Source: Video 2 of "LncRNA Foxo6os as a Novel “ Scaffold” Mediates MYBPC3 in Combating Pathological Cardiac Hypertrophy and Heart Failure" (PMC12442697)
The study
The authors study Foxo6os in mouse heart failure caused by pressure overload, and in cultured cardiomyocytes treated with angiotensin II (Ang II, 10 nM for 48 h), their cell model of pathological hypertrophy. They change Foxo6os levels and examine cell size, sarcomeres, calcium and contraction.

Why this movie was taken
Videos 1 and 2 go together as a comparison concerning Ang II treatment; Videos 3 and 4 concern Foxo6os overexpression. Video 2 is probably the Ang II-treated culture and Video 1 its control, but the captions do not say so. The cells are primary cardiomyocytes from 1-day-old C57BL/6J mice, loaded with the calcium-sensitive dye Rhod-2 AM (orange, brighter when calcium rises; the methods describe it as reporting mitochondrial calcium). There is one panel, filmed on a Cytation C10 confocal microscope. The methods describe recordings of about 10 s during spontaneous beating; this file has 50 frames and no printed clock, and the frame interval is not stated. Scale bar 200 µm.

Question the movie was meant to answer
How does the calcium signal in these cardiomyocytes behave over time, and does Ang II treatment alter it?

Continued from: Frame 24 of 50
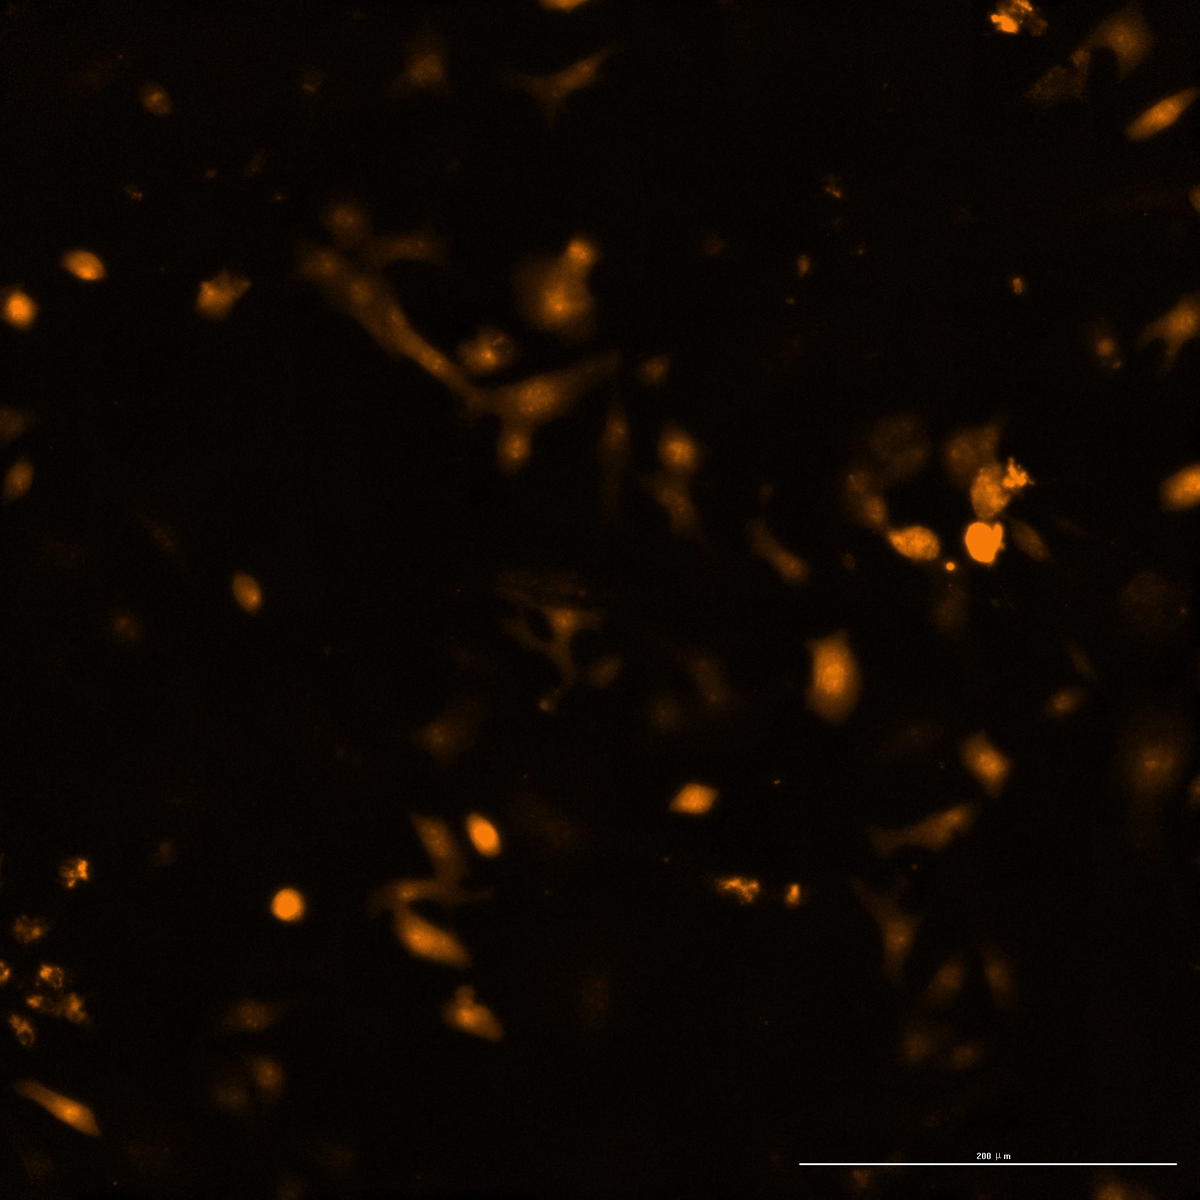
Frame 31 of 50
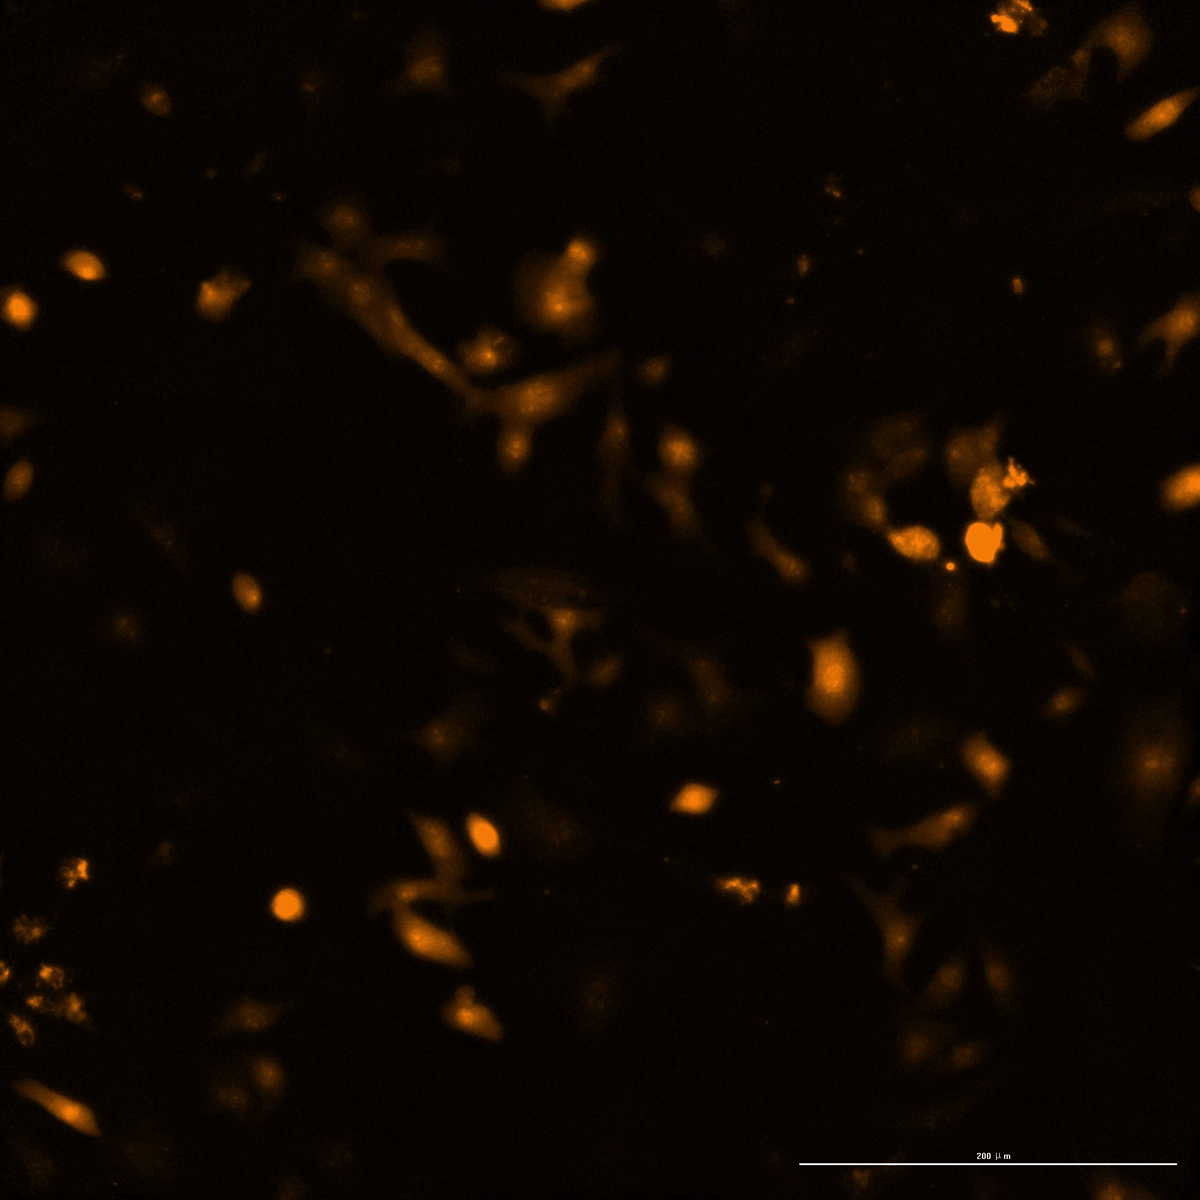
The coupled cardiomyocytes continue to beat, at the edge of what the dye can show. The chain and its neighbours brighten faintly near frames 26 to 27 and at frame 30, each by about 5-6% of the first transient, still in step with the 3.5-frame rhythm. The unbroken timing means the cells are probably still excited at about 0.7 s intervals, while the calcium released per beat, or its report by Rhod-2, has collapsed. Failed pacing or failed spread would instead leave gaps or drop cells out.

Resting Rhod-2 in the network keeps climbing and now stands above its early level by more than a third of the first transient. Removal by SERCA and the exchanger may no longer keep up with entry and leak, although intensity gives no absolute concentration. The spindle-shaped group behaves similarly: it gives small rises at frames 26 and 31 on a high floor. One spread cell beyond the chain also flickers at frame 26. Shrinking transients in separate groups point to a shared influence on the cells, such as light or dye load, and cannot be assigned to Ang II.

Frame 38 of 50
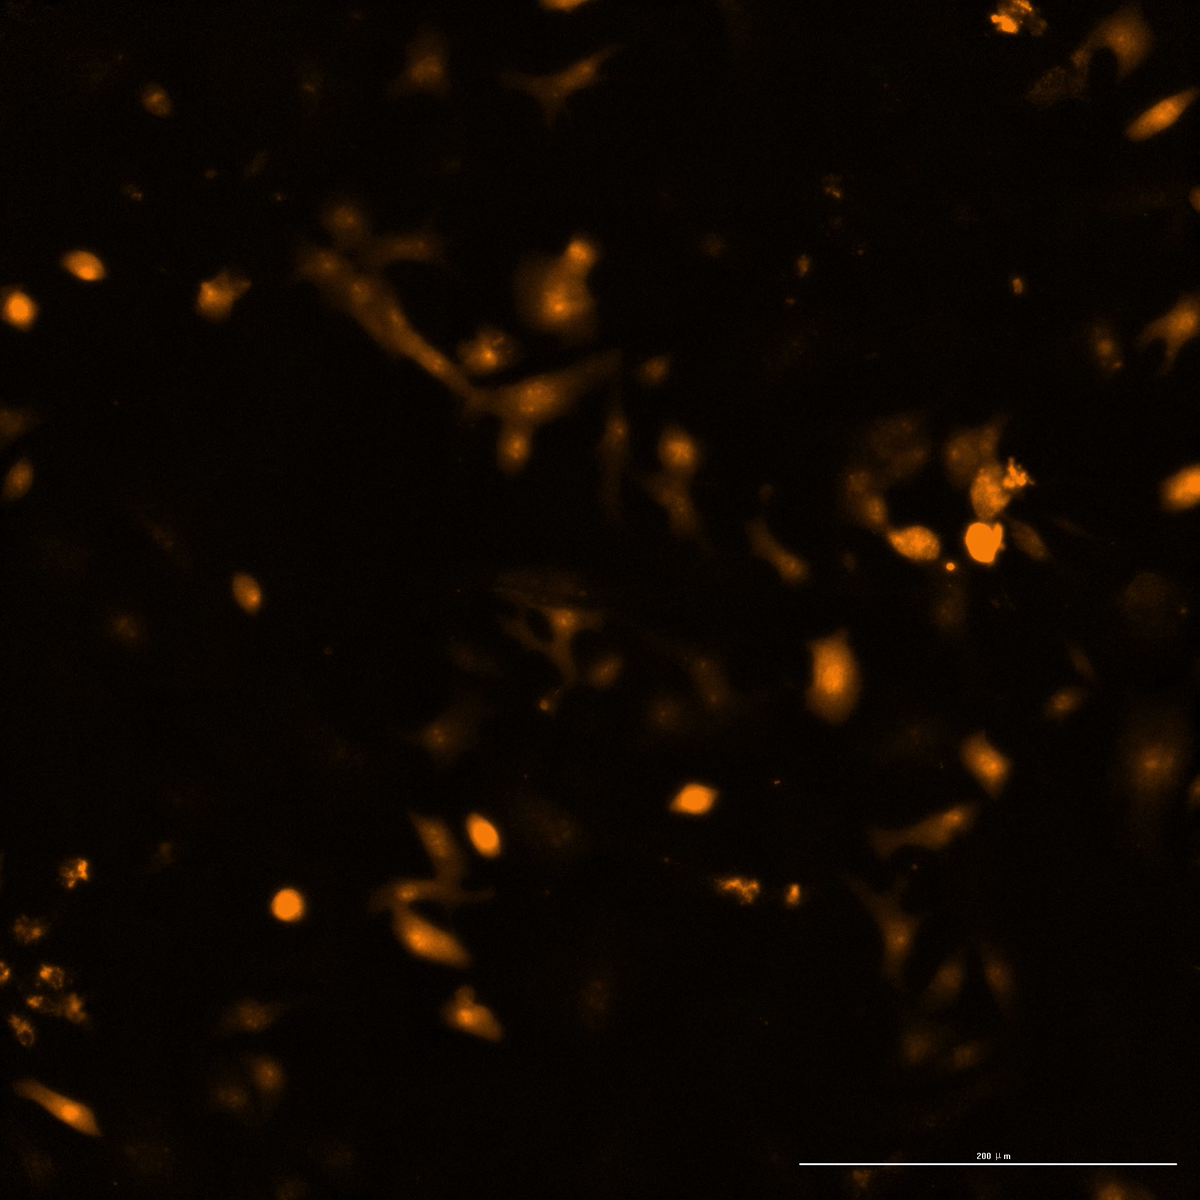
The coupled cardiomyocytes now show almost no calcium transient. Any ripple near frames 34 and 37 to 38, where the 3.5-frame rhythm would fall, is about 3% of the first transient and only marginally above noise. Electrical activity could be continuing without a visible calcium swing, or could be stopping; Rhod-2 alone cannot tell these apart. The network's resting signal has risen by nearly half the height of the first beat.

Other cells are not quiet. A small cell beyond the chain flashes by about a third at frame 32, after earlier, unevenly spaced flashes, and the spread cell near it brightens by about a fifth at frame 33. At frame 35 a compact, lozenge-shaped cell, which had been brightening steadily, jumps by about a fifth and then stays high. A rise that does not reverse suggests lost calcium control in a stressed cell, not a beat.

Most cells are brighter than at the start, while debris has dimmed only slightly, so bleaching is small and a focus shift does not explain the rise. Slow calcium loading is the simplest reading, with light stress a possible cause.

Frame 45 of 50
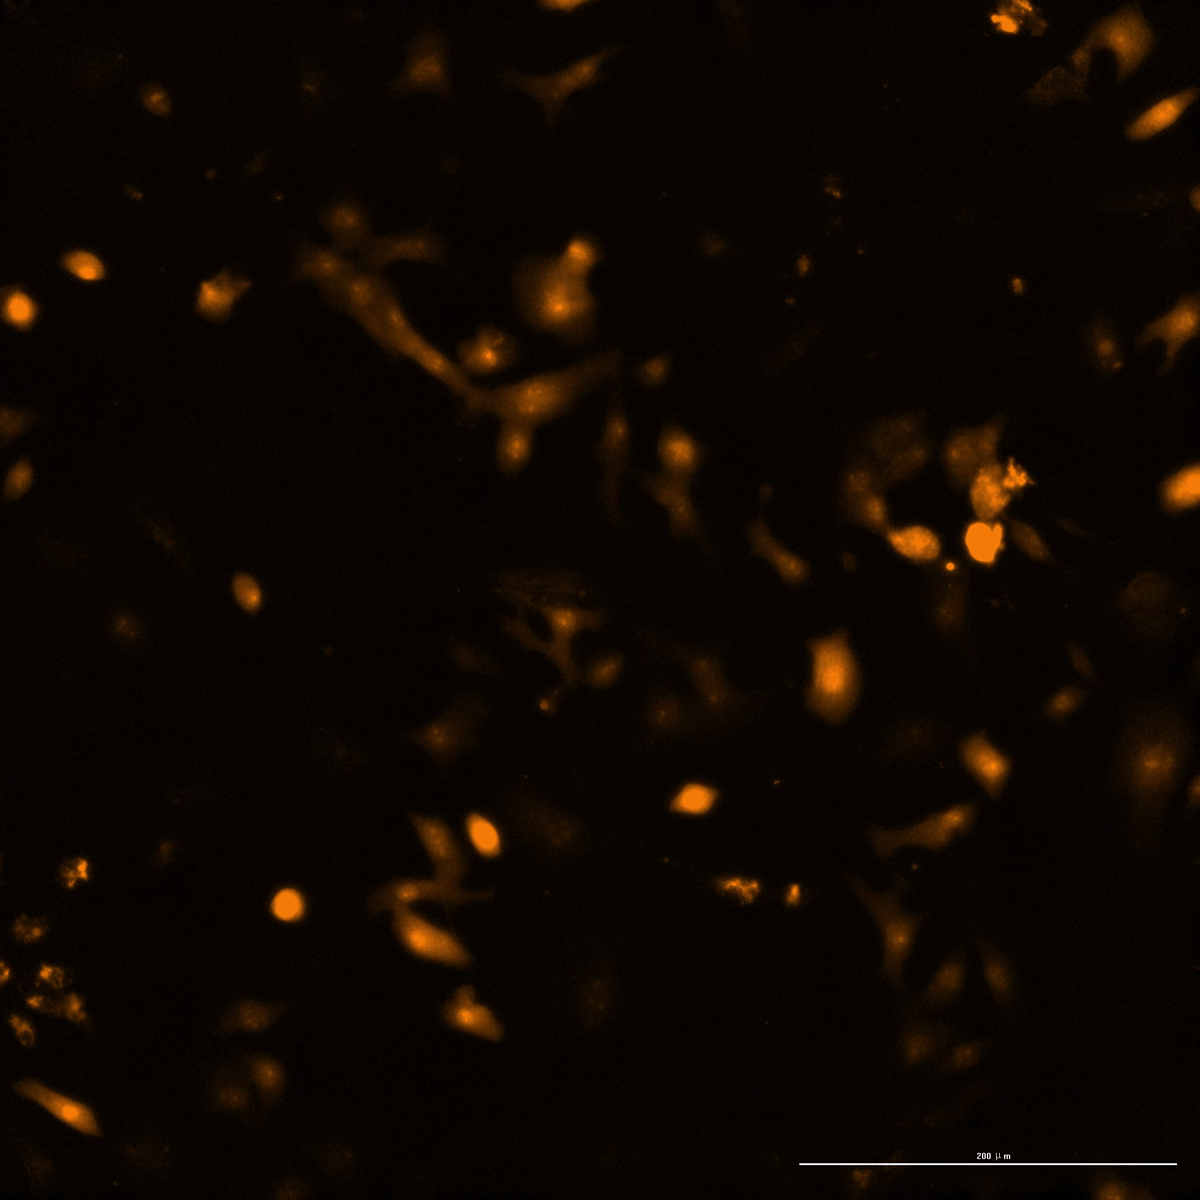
The coupled cardiomyocytes no longer show a measurable beat. Rhod-2 in the branching chain, the large spread cell and their small neighbours has no shared rise that stands out from noise, and its slow climb has nearly levelled off, at about half the first transient above the early resting level. The network did not stop abruptly: its transients shrank beat by beat on an almost unchanged rhythm until they vanished. That history favours failing calcium release or entry over a pacemaker that simply switched off.

Separate cells still have events. A spread cell at the field's edge, far from the chain, jumps by about 40% at frame 40 and settles only slightly lower, and the small cell that flashed at frame 32 does so again at frame 43. The large isolated cell stays bright without beating. Single, poorly reversed rises are becoming the main activity, which fits cells losing the ability to clear calcium. Light stress, dye load and Ang II all remain possible contributors.

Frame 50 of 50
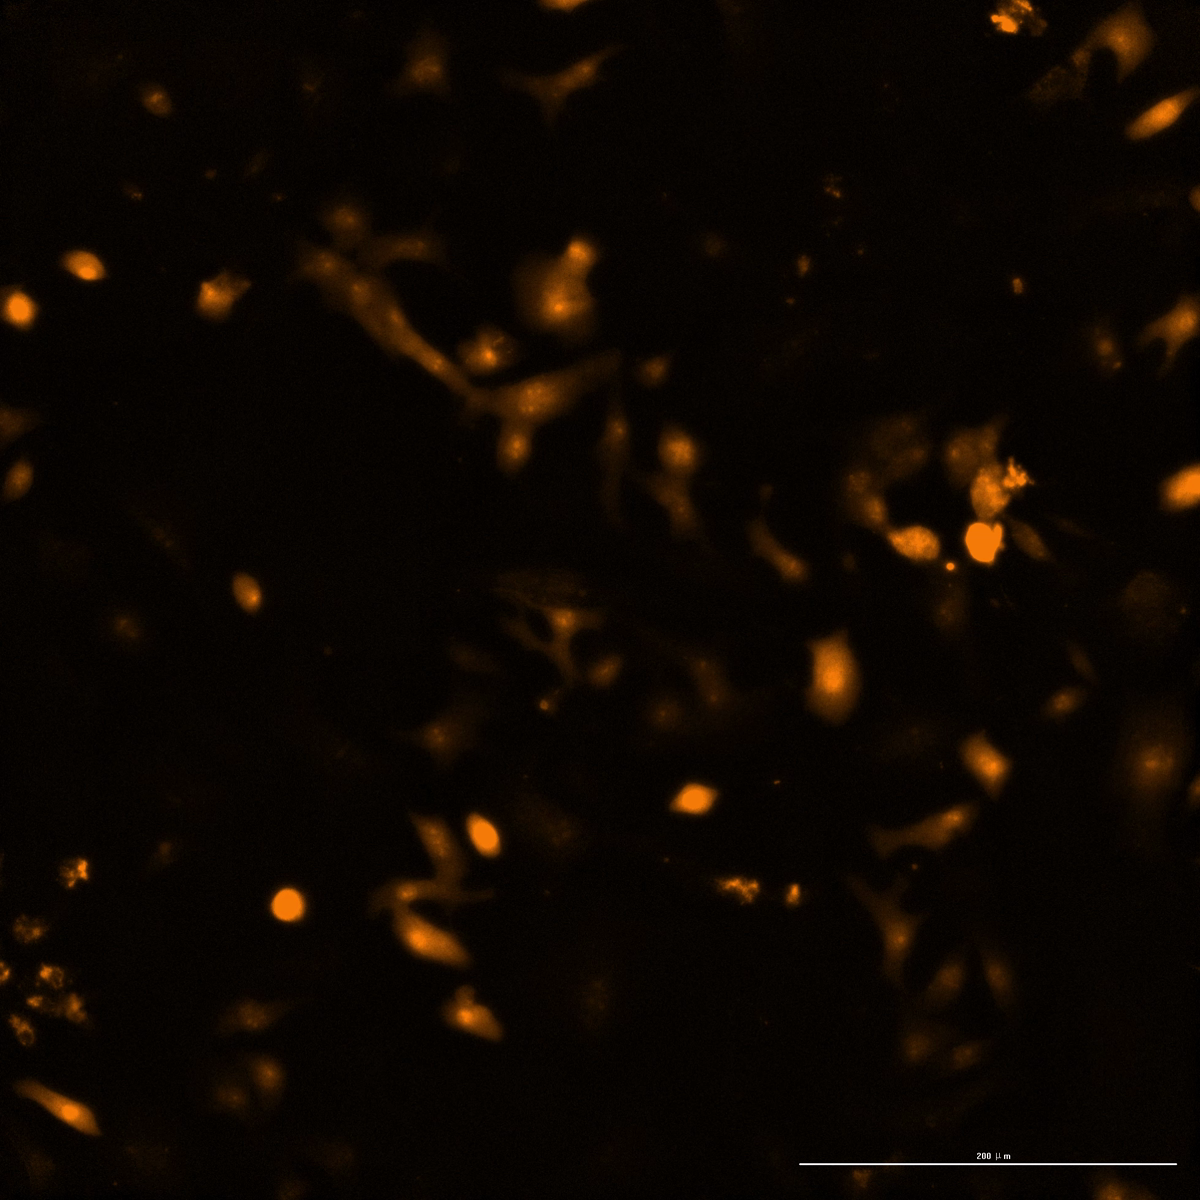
The coupled cardiomyocytes end with no visible beat and a raised resting signal. Rhod-2 in the branching chain, the large spread cell and their small neighbours is almost level from frame 45 to 50, about 40-50% brighter than between the first beats. Most other cells hold steady too, but the isolated round cell that surged at frame 19 is climbing again, by about 10% over the last few frames, so calcium control in that cell is probably failing.

Over the whole movie, one network beat about every 3.5 frames, roughly 0.7 s if the file lasts 10 s, while its transients faded from full size to about 6% by frame 30 and then disappeared. Its resting signal rose as they faded, and most cells brightened too. Debris dimmed slightly, so bleaching did not hide the beats.

Shrinking beats on a rising floor suggest impaired calcium release and clearance. They would be compatible with an Ang II effect, but illumination or dye load could do the same. Separating these needs Video 1, matched cultures, lower light and faster sampling.

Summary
In these neonatal cardiomyocytes, action potentials normally open L-type channels, ryanodine receptors amplify the calcium entry, and SERCA and sodium-calcium exchange restore rest. Here one network (the branching chain, the large spread cell, small neighbours and an outlying elongated cell) beat spontaneously about every 3.5 frames, roughly 0.7 s or 86 per minute if the file spans 10 s. Its beats appear at frames 2, 6, 9, 13, 16, 19 to 20, 23, 26 to 27 and 30. The rise shrank to about 63% of the first at frame 9, 24% at frame 16, 10% at frame 23 and 6% at frame 30, and was lost in noise by about frame 40. Each early transient lost about three quarters of its height within one frame. As the beats faded, resting Rhod-2 in the network rose by 40-50%. A second, spindle-shaped group fired at frames 12, 15, 20, 26 and 31 on a rising floor. Several single cells fired on their own timing, and some jumped and stayed high (frames 35 and 40). Debris dimmed slightly, so neither bleaching nor a general brightening of the image explains this.

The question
The movie answers the first half well: calcium rises and falls in a regular, shared rhythm, but the transients dwindle while resting signal climbs. It does not show that Ang II is responsible. Video 1, probably the control, shows the same fading of transients and rise of resting signal, as do Videos 3 and 4. Video 1 has somewhat more beating cells (about half of the measured cells or cell groups, against a third here), and its repeating groups are, if anything, slower, at about four to five frames per beat. With one field each and no treatment labels, this supports no conclusion about Ang II. Sampling is too coarse for true peaks or decay rates, and the diffuse signal does not isolate mitochondrial calcium, since Rhod-2 can report large cytosolic transients (PMC8818789).

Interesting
1. The rhythm outlived the calcium transient. Regular timing with shrinking rises points to failing calcium entry, release or clearance more than to a failing pacemaker. I am confident of the fading and the timing to about frame 30, but not of the cause. Because all four recordings fade alike, light acting on dye-loaded cells is a leading guess; calcium dyes can be phototoxic (PMC9332902). Lower light, intermittent exposure, voltage imaging and a caffeine test of store content would separate the possibilities.

2. Cells without visible contact shared a rhythm. Some, up to about 350 µm from the chain's far end, rose in the same frame. The large isolated cell and two compact cells beat at nearly the same rate but about half a frame late. Fibroblast bridges are one candidate: in patterned cultures, fibroblasts linked two cardiomyocyte networks, and conduction slowed as more were placed between them (PMC3123623). Independent pacing at a similar rate is the alternative. Connexin-43 staining, fast voltage imaging and gap-junction block would test it.

3. Resting signal rose in most cells, in the beating network and outside it, and by a similar fraction in the dim margins and bright centres of the chain cells. That argues against a purely nuclear rise and fits calcium loading of whole cells. Some compact cells then surged abruptly, probably through lost calcium control. My confidence in the rise is high, but a light-induced change in the dye could imitate it. A ratiometric indicator and a calcium-free control would test this.

